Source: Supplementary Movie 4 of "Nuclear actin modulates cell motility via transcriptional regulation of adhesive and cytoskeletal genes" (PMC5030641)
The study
The authors ask what actin inside the nucleus does in human keratinocytes. They compare the parental HaCaT line with HaCaT lines stably expressing GFP-tagged wild-type β-actin, or GFP-tagged β-actin carrying a nuclear localization sequence (NLS-actin), which forces actin to accumulate in the nucleus. They examine gene expression, the cytoskeleton and cell behaviour.

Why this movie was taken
It is the NLS-actin half of a pair of random migration movies; the other shows the parental line. Cells were seeded sparsely on collagen-coated coverslips, with no scratch wound. Single panel, transmitted-light greyscale that looks like phase contrast; no fluorescence is shown, so the GFP-actin is not visible. No clock, label or scale bar. The supplement gives 10 min per frame over 12 h, but the file has 112 frames (about 18.5 h at that rate), and the methods say every 30 min for 24 h, so the timing is uncertain. The length fits the parental movie's stated 18 h better, so the line filmed is not fully certain.

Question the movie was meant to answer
How do individual NLS-actin keratinocytes move when free to migrate, in speed and in directionality?

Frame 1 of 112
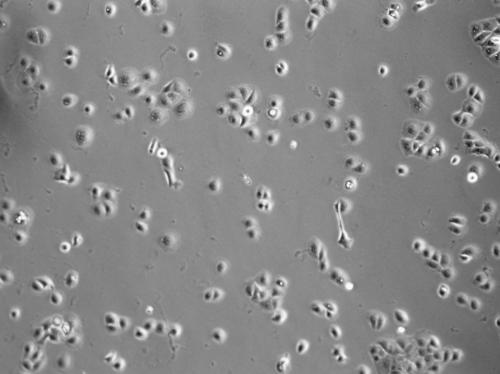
These are HaCaT keratinocytes, epithelial cells that normally grip collagen through integrins and crawl by polymerising actin into a lamellipodium at the front while myosin contracts and frees the rear. Cadherin junctions and desmosomes couple neighbours, so a keratinocyte's path depends on both its own polarity and its attachments. The experiment asks whether loading the nucleus with actin alters this machinery. In other cells nuclear actin binds the SRF coactivator MRTF and takes part in transcription, so it could change adhesion and cytoskeletal genes, but nothing here reports actin itself, and the line filmed is not fully certain. With no wound to give direction, any persistence must come from the cells themselves.

The cells have already attached. Many sit as singles, pairs or short chains with a thick nuclear region and a modest flattened skirt, while others form islands with tight shared borders, so cohesion is strong even at low density. Pairs are probably recent daughters or chance contacts. Few cells have an obvious broad front. One exception is drawn out into a long, narrow body with a fanned end, its other end still against a neighbour, probably stretched by traction against a retained attachment. Scattered round, refractile cells may be mitotic, loosely attached or dying; one frame cannot separate these, nor reveal speed or direction.

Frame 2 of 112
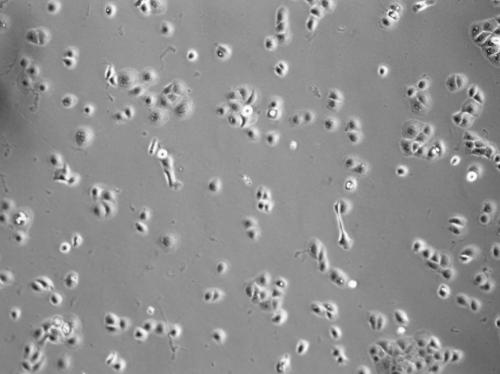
The keratinocytes barely travel over one interval: nuclei, pair borders and island outlines hold their places to within a small fraction of a cell diameter. Adhesion and contraction are probably near balance in most cells, with edges extending and retracting without net advance, but one step is too short to judge speed or persistence.

The stretched cell remains anchored beside its neighbour while its fanned end changes outline, becoming slightly more compact. The tail has neither let go nor clearly lengthened, so the front is remodelling while rear release, the myosin- and adhesion-dependent step, may be what limits it.

A bright, round cell shifts slightly away from the spread cells it had been touching. With no visible lamellipodium, it is more likely a loosely held or dying cell being displaced than one crawling, and such cells should not count as migration.

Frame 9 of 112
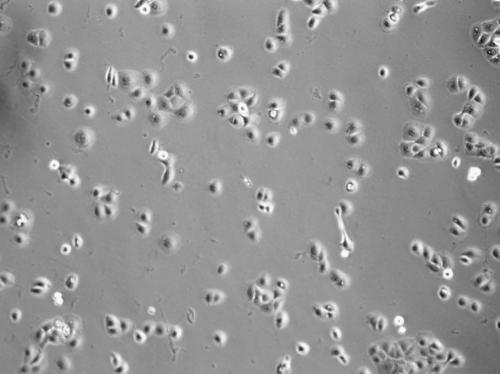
The population is cycling as well as crawling. Several spread keratinocytes abruptly round up: one near the large lower island, one beside a small cluster, and, in the latest frame, one at the end of a chain. This fits mitotic rounding, when cells dismantle focal adhesions and stiffen the actomyosin cortex. Another such cell goes from rounding to two lobes in about five frames and is probably in cytokinesis. About 50 min for that sequence suits 10 min per frame better than 30, though it is only suggestive. Below the right-hand island, a cell that was already round gains a second bright sphere at frame 8, but this is its spread neighbour drawing in and rounding beside it, so two adjacent cells are probably in mitosis together.

Migration stays slow. Some pairs turn their shared border without travelling, as if coupled cells mostly pivot around each other rather than advance.

The stretched cell keeps its tail beside its neighbour, its span shortening slightly and its body thickening, so contraction may be starting to win. The loose round cell crosses open substrate and lodges at its fanned end, supporting passive drift, not crawling.

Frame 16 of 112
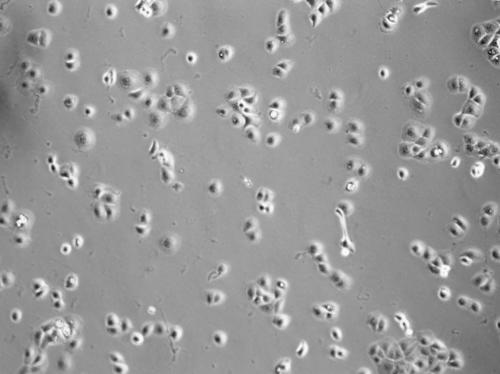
Several keratinocytes complete division, settling the earlier ambiguity: the round cells near the lower island, beside the small left-hand cluster and at the chain's end were mitotic. The first two cleave, then their daughters lose their bright, refractile look and flatten as they presumably rebuild integrin adhesions. A rounded cell within the central cluster follows the same course. The chain-end cell stays round for about five or six intervals and only now becomes two lobes, so it is probably just entering cytokinesis. That is about an hour at 10 min per frame, again favouring the shorter interval.

Daughters remain side by side, supporting division as one source of the many pairs, and apparent displacement here is partly rounding and respreading. Interphase cells still mostly hold position.

The stretched cell keeps both ends attached and its length nearly constant, so contraction is not clearly winning as I suggested; tension and adhesion look balanced. The round cell remains lodged at its fanned end without dividing or spreading.

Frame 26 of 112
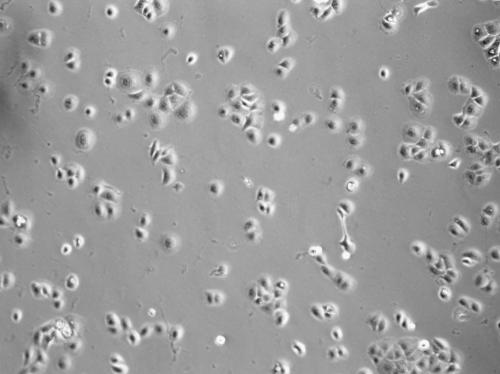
Division and respreading still change the population more than crawling does. The chain-end cell I thought was entering cytokinesis has divided, and its daughters lose their refractile look within about three to five frames and settle flat among their neighbours. The two spheres pressed together below the right-hand island open into about four flat bodies by frame 20, so both appear to have divided. Integrin adhesions are presumably reassembling and junctions re-forming, so island growth here owes much to proliferation.

New cells enter mitosis. The keratinocyte topping the chain beside the stretched cell rounds by frame 18 and becomes two lobes at frame 24, roughly an hour at 10 min per frame. A solitary cell and one inside the large lower island also round and stay round, so neighbour contact does not prevent this; both are probably mitotic, but neither has visibly cleaved.

Interphase cells mostly move less than a cell diameter. Some lower-left neighbours close gaps and join chains, as cadherin adhesion would favour. The stretched cell remains anchored at both ends, so rear release still appears blocked.

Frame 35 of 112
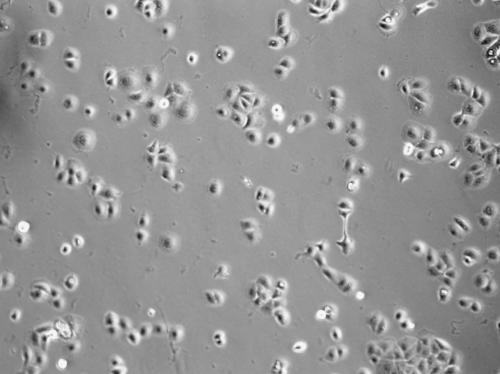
Proliferation keeps outpacing migration. The solitary round cell and the one inside the large lower island, which I had left unresolved, both cleave almost at once and their daughters dull and flatten by about frame 31, so both were mitotic. The pair topping the chain also respreads and extends new edges. Fresh rounding follows: a cell at the edge of the right-hand island retracts at frame 27, is spherical by 29 and lobed soon after, while at least four others are round by frame 32 and remain so, probably in mitosis, though uncleaved.

The loose round cell leaves the fanned end and travels steadily to the end of the nearby chain, the longest obvious displacement here. Without a visible lamellipodium, it is probably drifting; weakly adhesive amoeboid movement cannot be excluded.

The stretched cell stays bridged at nearly the same length, and its border with the neighbour turns crosswise to its axis, as tension through a shared junction could produce. Other interphase cells mainly pivot and reshape in place.

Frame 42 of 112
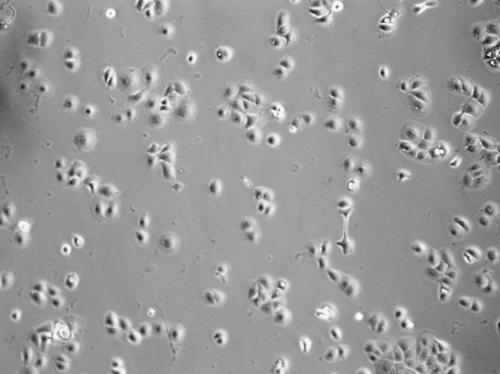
The round cells left unresolved last time were mostly mitotic. In the cluster left of centre, one stays spherical through frame 36, is lobed at 37 and clearly two by 39, and its daughters lie dull and flat by 42. Others at the lower left and below the chain also split, and the pair at the right-hand island's edge respreads into its border, presumably rebuilding integrin adhesions and junctions. A solitary cell and one in the top island have newly rounded. By contrast, a bright double body inside the right-hand island never flattens, so it may be a dying or vacuolated cell.

The daughters topping the chain draw in the short edges they had put out and become more compact, one of them narrowing, so that spreading produced no lasting polarity or advance. The stretched cell remains bridged at nearly constant length.

The loose round cell leaves the chain's end and moves about three of its own diameters across open substrate, with no visible lamellipodium, still consistent with passive drift. Spread interphase cells mostly hold position.

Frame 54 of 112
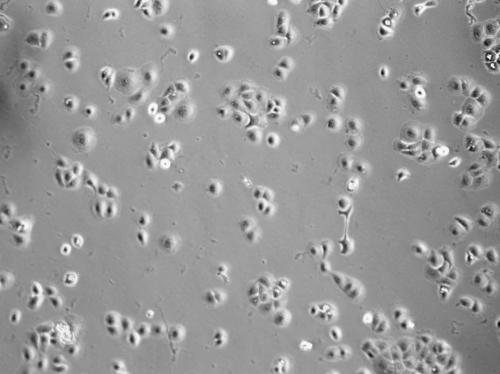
Proliferation still reshapes these islands more than crawling does. One keratinocyte between a small left-hand cluster and a neighbouring pair shows the whole course: spread at frame 42, round by 44, lobed by 48, with daughters flattening by 52. That is about 80 min from rounding to early respreading at 10 min per frame. The daughters fill the gap, linking the groups without migrating. The solitary cell and top-island cell left unresolved last time have also divided. Two adjacent upper-left cells have newly rounded within a few frames, perhaps by chance, and others are rounding in nearby clusters.

The bright double body in the right-hand island stays, but the crescent-shaped cell wrapped around its outer side draws in and becomes a sphere at the island's margin by frame 49, probably entering mitosis. The crescent shape of the cells around the bright body suggests a large vacuole or an engulfed cell.

The stretched cell's fanned end becomes more compact, but its bridge persists, so local retraction has not freed the rear. The loose round cell halts in the open, roughly doubles its area as it elongates at frames 46–51, then draws up against a nearby pair. Attachment and active shape change now look more plausible than drift alone.

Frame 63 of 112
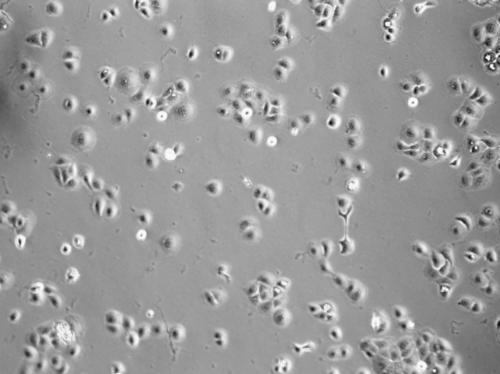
Division and respreading still dominate. A keratinocyte at the upper right completes cleavage and its daughters flatten within about nine frames, while the cell below them newly rounds. Another, near the top edge, is round by frame 55, lobed by 59 and duller by 63, and a lower-left cell divides on a similar schedule. One of the adjacent upper-left pair appears to have divided; the other stays round. New rounding appears in the central cluster, a solitary cell just below it, one cell of a left-hand pair and the large lower island, probably mitotic but not yet cleaved.

The sphere at the right-hand island's margin becomes lobed at frame 56 and two dark daughters by 62–63, so it was mitotic, while the bright body beside it persists. In a cluster left of centre, the spread neighbour of a cell round since frame 53 draws in at 59–60, and the two press into one large, irregular, bright mass that compacts without opening. Two adjacent mitoses are likeliest; blebbing or fusion cannot yet be excluded.

The loose cell wedges over its neighbours in the pair but stays refractile, so its grip is probably partial, or it is being engulfed. The stretched cell remains bridged, and other spread cells mostly reshape in place.

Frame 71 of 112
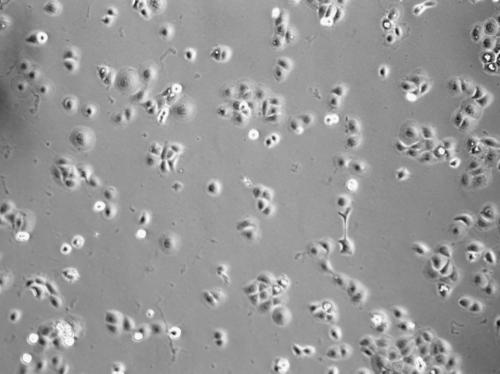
Mitosis still accounts for most of the change. The solitary cell below the central cluster shows a lobed cleavage figure by frame 66 and two dark, flattening daughters by 71, and the round cell in the central cluster has divided too. A keratinocyte at the left edge rounds by frame 64 and becomes two-lobed at about 70, again near an hour at 10 min per frame. New rounding appears in a left-hand pair, beside the central cluster, and at the end of the lower-left chain.

The large, bright, irregular mass left of centre opens at frames 66–68 into a rosette of four dark bodies, which then spread as elongated, closely packed cells. Since two neighbours had rounded into that mass, two adjacent divisions account for the four daughters without death or a multipolar spindle, although the paired timing could still be chance.

One round cell in another left-hand pair remains uncleaved throughout, so delayed mitosis or damage is possible. The stretched cell stays bridged, and other spread cells travel little.

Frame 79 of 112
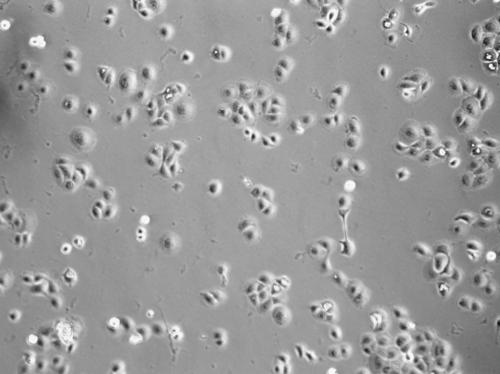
The keratinocytes still change place mainly by dividing. In a left-hand pair, the upper cell rounds at frame 72 beside a partner already round; the partner is lobed by 75 while the upper remains uncleaved. If they are sisters, an inherited cell-cycle phase would explain the near-synchrony. In a nearby chain, a round cell elongates at 74, shows two dark bodies at 75–76 and is flat by 78, about 40 min at 10 min per frame.

The lone sphere below the central cluster cleaves between frames 76 and 78, and its daughters make a row with the adjacent pair, so division lengthens the chain without crawling. A large, thinly spread upper-left cell draws in sharply by frame 79, perhaps beginning mitotic rounding.

One keratinocyte in a small upper-right group elongates and shifts about a cell width from its neighbours, a rare hint of active migration. Most spread cells hold position, and the stretched cell remains bridged, its forked end narrowing.

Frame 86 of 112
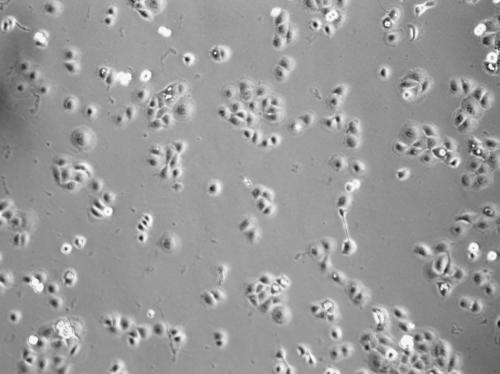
The keratinocytes are in another wave of division. The large upper-left cell, apparently the one I suspected of entering mitosis, becomes a sphere within a single interval after frame 79, and its spread neighbour follows by 81. Its outline covers about 1.4 times the area of that neighbour's. At 85 the large cell breaks into three or more bright lobes. A multipolar division of a polyploid cell would explain both its size and its lobes, but cortical blebbing cannot be excluded until the lobes flatten. The neighbour stays round.

A solitary cell near the top rounds by 81 and is two-lobed by 85–86. The unresolved upper cell of the left-hand pair, round since 72, finally cleaves around 83, and its daughters are flattening in line with its partner's by 86. Its mitosis was slow but not arrested. A sphere beside the stretched cell's neighbour also becomes lobed, probably in cleavage.

The stretched cell changes at both ends while the thin bridge persists. Its fork against the neighbour folds into a narrow, dark tip by 84–86, so the rear contact shrinks without letting go. At 84–86 its far body also draws into a compact, rounded form, through contraction or perhaps early mitotic rounding. Other cells barely travel.

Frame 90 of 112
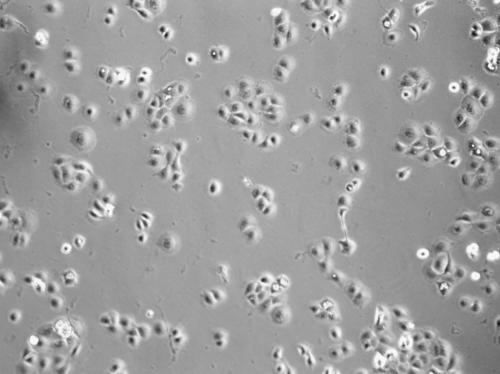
The keratinocytes enter and leave mitosis together in several places, which still explains most of the change. The round neighbour of the large lobed upper-left cell elongates at frame 87, is lobed by 88 and shows two dark daughters by 90. The solitary top cell and the sphere beside the stretched cell's neighbour also complete division, their daughters dulling as they presumably rebuild adhesions. The large cell's lobes close up by 89 and two dark patches appear in it by 90, so it is starting to open, though how many daughters it makes is unresolved.

Fresh rounding begins among the right-hand groups. A spread cell beside the lower-right cluster draws in at 89 and is a sphere by 90, while another nearby and one at the edge of the upper-right island also become spherical. The speed suits mitotic entry, with adhesion loss and cortical tension acting together, but none has cleaved.

The stretched cell's compact far body regains an angular, flattened outline while its bridge persists. This argues against the early mitotic rounding I suggested and favours reversible contraction and respreading. Other interphase cells barely travel.

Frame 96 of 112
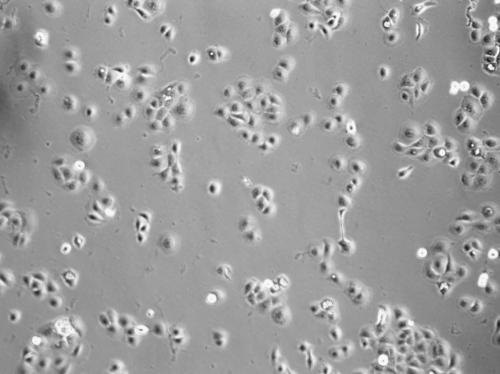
One keratinocyte may be dividing into more than two. The large upper-left cell, lobed earlier, dulls and spreads into two dark bodies with a still-bright mass between them instead of staying blebbed, which favours the multipolar division I left open. HaCaT cells are commonly hypotetraploid (PMC7865644), so polyploidy or extra centrosomes could explain this, and it need not reflect nuclear actin. On the right, another bright figure opens between frames 93 and 95 beside its spread partner. Two of the three bodies are its daughters and the third is that partner, so this is an ordinary division.

Ordinary mitosis continues elsewhere too. The sphere nearby elongates abruptly at frame 94, while a second keratinocyte rounds beside the one at the upper-right island's edge by frame 92; the latter two remain uncleaved. Cells in a left-hand island, a lower central pair and a chain right of centre newly round at frames 94 to 96.

The stretched cell's bridge straightens without shortening, suggesting tension still held by both anchors. A solitary cell nearby becomes longer and more pointed but barely advances, so polarity does not guarantee travel.

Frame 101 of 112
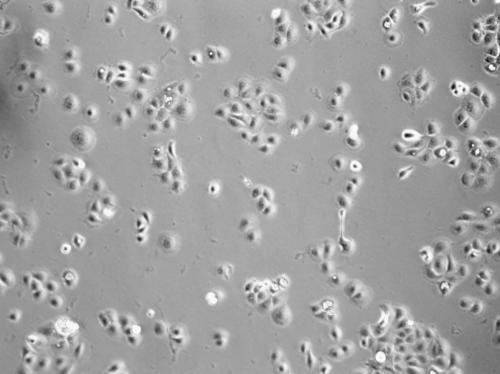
The keratinocytes finish one group of mitoses while others round up. On the right, the cell that elongated at frame 94 shows two dark daughters by 98, and a sphere just above it cleaves between 97 and 99. Both pairs of daughters soon lie flat against neighbours, presumably by rebuilding integrin adhesions and junctions. The two spheres at the upper-right island's edge, left uncleaved before, press together and become a tight group of about three or four dark bodies by 101, so two adjacent divisions are likely. In the large upper-left cell a third, smaller dark body appears between the first two at 99–101, which strengthens the case for a tripolar division with unequal daughters.

A sphere touching the nearby ring-like group is lobed at 97 and shows two dark bodies by 101, the course of an ordinary division. A broadly spread cell in the right-hand island collapses into a refractile teardrop within the last interval, and one in the chain right of centre becomes spherical almost as fast; both probably are entering mitosis. The cell above it in that chain, round since about 96–97, is two-lobed by 101.

The stretched cell stays bridged at nearly constant length, and other interphase cells barely travel.

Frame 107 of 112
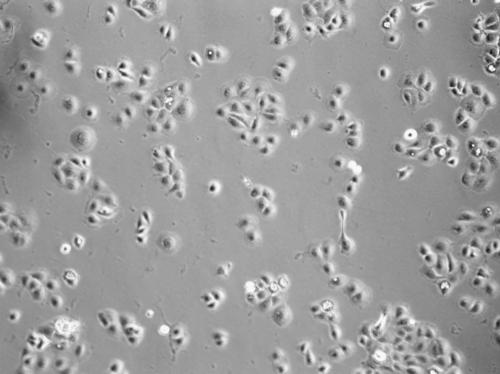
The keratinocytes complete several divisions left open before. The two daughters beside the ring-like group flatten by about frame 104 and join its edge. The upper-right group settles as four flat bodies, supporting two adjacent divisions. In the chain right of centre, the lobed cell shows two dark daughters at 103–104 and they spread, while the one below stays round until 107, when it becomes two-lobed, roughly an hour after rounding at 10 min per frame. A lower central cell opens at 104; three dark bodies are visible, but the third is the neighbour that was there before, so this too is an ordinary division. In the large lower island, a long-standing sphere turns irregular and many-lobed at 103–105 without giving clear daughters, so abnormal division or blebbing is possible.

One cell near a lower-left group goes from spread to spherical between 105 and 106, as fast as mitotic rounding elsewhere. The teardrop in the right-hand island is now a sphere, still uncleaved.

The pointed solitary cell near that island shortens without advancing, so its polarity was transient. The stretched cell remains bridged.

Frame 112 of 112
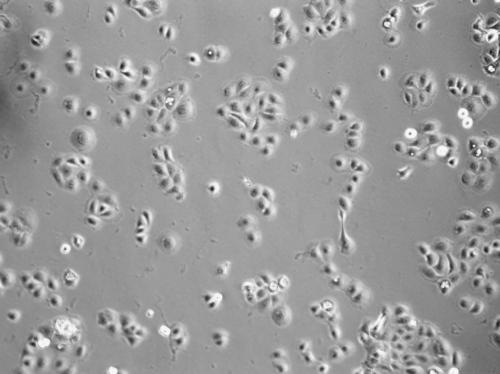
The keratinocytes end the movie still dividing more conspicuously than they migrate. In the chain right of centre, the two-lobed cell shows dark daughter bodies at frame 109 and both dull by 110, so respreading follows cleavage quickly. The irregular sphere in the large lower island dims into a spotty patch without clear daughters, so failed division or death is possible. In a spread pair at the right, one cell becomes spherical at 109 and its partner at 111, as sisters with similar cell-cycle timing might. In the lower central group the neighbour of the new daughters rounds at 109. In the right-hand island, the cell holding the persistent bright body swells at 111 and becomes a smooth sphere by 112; these last four are probably entering mitosis, but none has cleaved. The other sphere in that island, formerly the teardrop, stays round throughout, so it may be delayed or dying.

The stretched cell's bridge never released, leaving its path limited by rear attachment. Overall, most interphase cells reshape or pivot without sustained travel: those that could be followed throughout end a median of about a third of a cell width from their start, a slow, poorly persistent migration. The companion parental movie shows about three times that displacement, but with one field each, differing density and an uncertain file identity, a nuclear actin effect is supported rather than proven.

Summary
Keratinocytes crawl by coupling actin-driven protrusion to integrin grip, contraction and rear release, while junctions hold neighbours together. In this movie they reshaped constantly but travelled little. Of the cells that could be followed almost throughout, the median net displacement was roughly a third of a cell width, and several pairs mainly pivoted. Division changed the population much more: countable nuclei rose by about two fifths. From the first ten frames onward cells rounded, cleaved and flattened, often within six to eight frames, about an hour or slightly more at the uncertain 10 min per frame, though some mitoses were slower. Daughters usually stayed together, presumably by re-forming adhesions and junctions, so small groups became cohesive islands, clearly larger by frames 90 and 112. One stretched cell kept its thin bridge throughout; its far end compacted near frame 86 and respread by 90, yet the rear never released. A loose round cell crossed open substrate at frames 3–7 and 27–42, probably by drift, then halted, elongated and wedged against a pair by frame 54.

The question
The movie answers this in relative terms. Spread cells, presumed NLS-actin keratinocytes, migrate slowly with little sustained direction. Following nuclei in the same way in this movie and its parental companion, median net displacement over nearly the whole movie was about three times larger in the parental cells, and the gap was at least as wide for cells that began isolated. Over half the movie the ratio of net to total path was about 0.28 here and 0.47 in the parental cells. Total path differed much less, so the shortfall lies largely in persistence, although position noise inflates the path of slow cells. Elongated cells, including the pointed one at frames 96–107, reshape without lasting advance, and a shift of about a cell width at frame 79 was exceptional. Speed in micrometres per hour is unavailable without a scale bar and certain timing. This is one field per line, this field is more crowded, and the file's identity is not fully certain, so the contrast fits an effect of nuclear actin but cannot establish it, and nothing here shows the mechanism.

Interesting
First, the stretched cell's far body collapses and recovers while its bridge persists (frames 1–112). Rear release may be limiting, or the bridge may be a junctional tether. Persistence is certain, the mechanism is not; paxillin and E-cadherin imaging with laser cutting of the bridge would separate these.

Second, one unusually large cell rounds at frame 80, becomes lobed at 85 and opens into three unequal bodies by 99–102. Tripolar mitosis is likely but unproven. Other figures with three or four bodies resolve into two adjacent divisions (frames 8–20, 59–68) or two daughters beside an existing neighbour (frames 93–95, 104). HaCaT cells are commonly hypotetraploid (PMC7865644), which could account for it. Labelled histone and centrosomes, counted in both lines, would test it and any link to nuclear actin.

Third, some neighbouring cells round close together (frames 53–59, 72–75, 90–92, 109–111). Sisters may inherit cell-cycle timing, or neighbours may influence mitotic entry. Confidence is low because divisions are common enough to coincide by chance. Lineage tracking with a FUCCI reporter, comparing sisters with unrelated neighbours, would distinguish these.

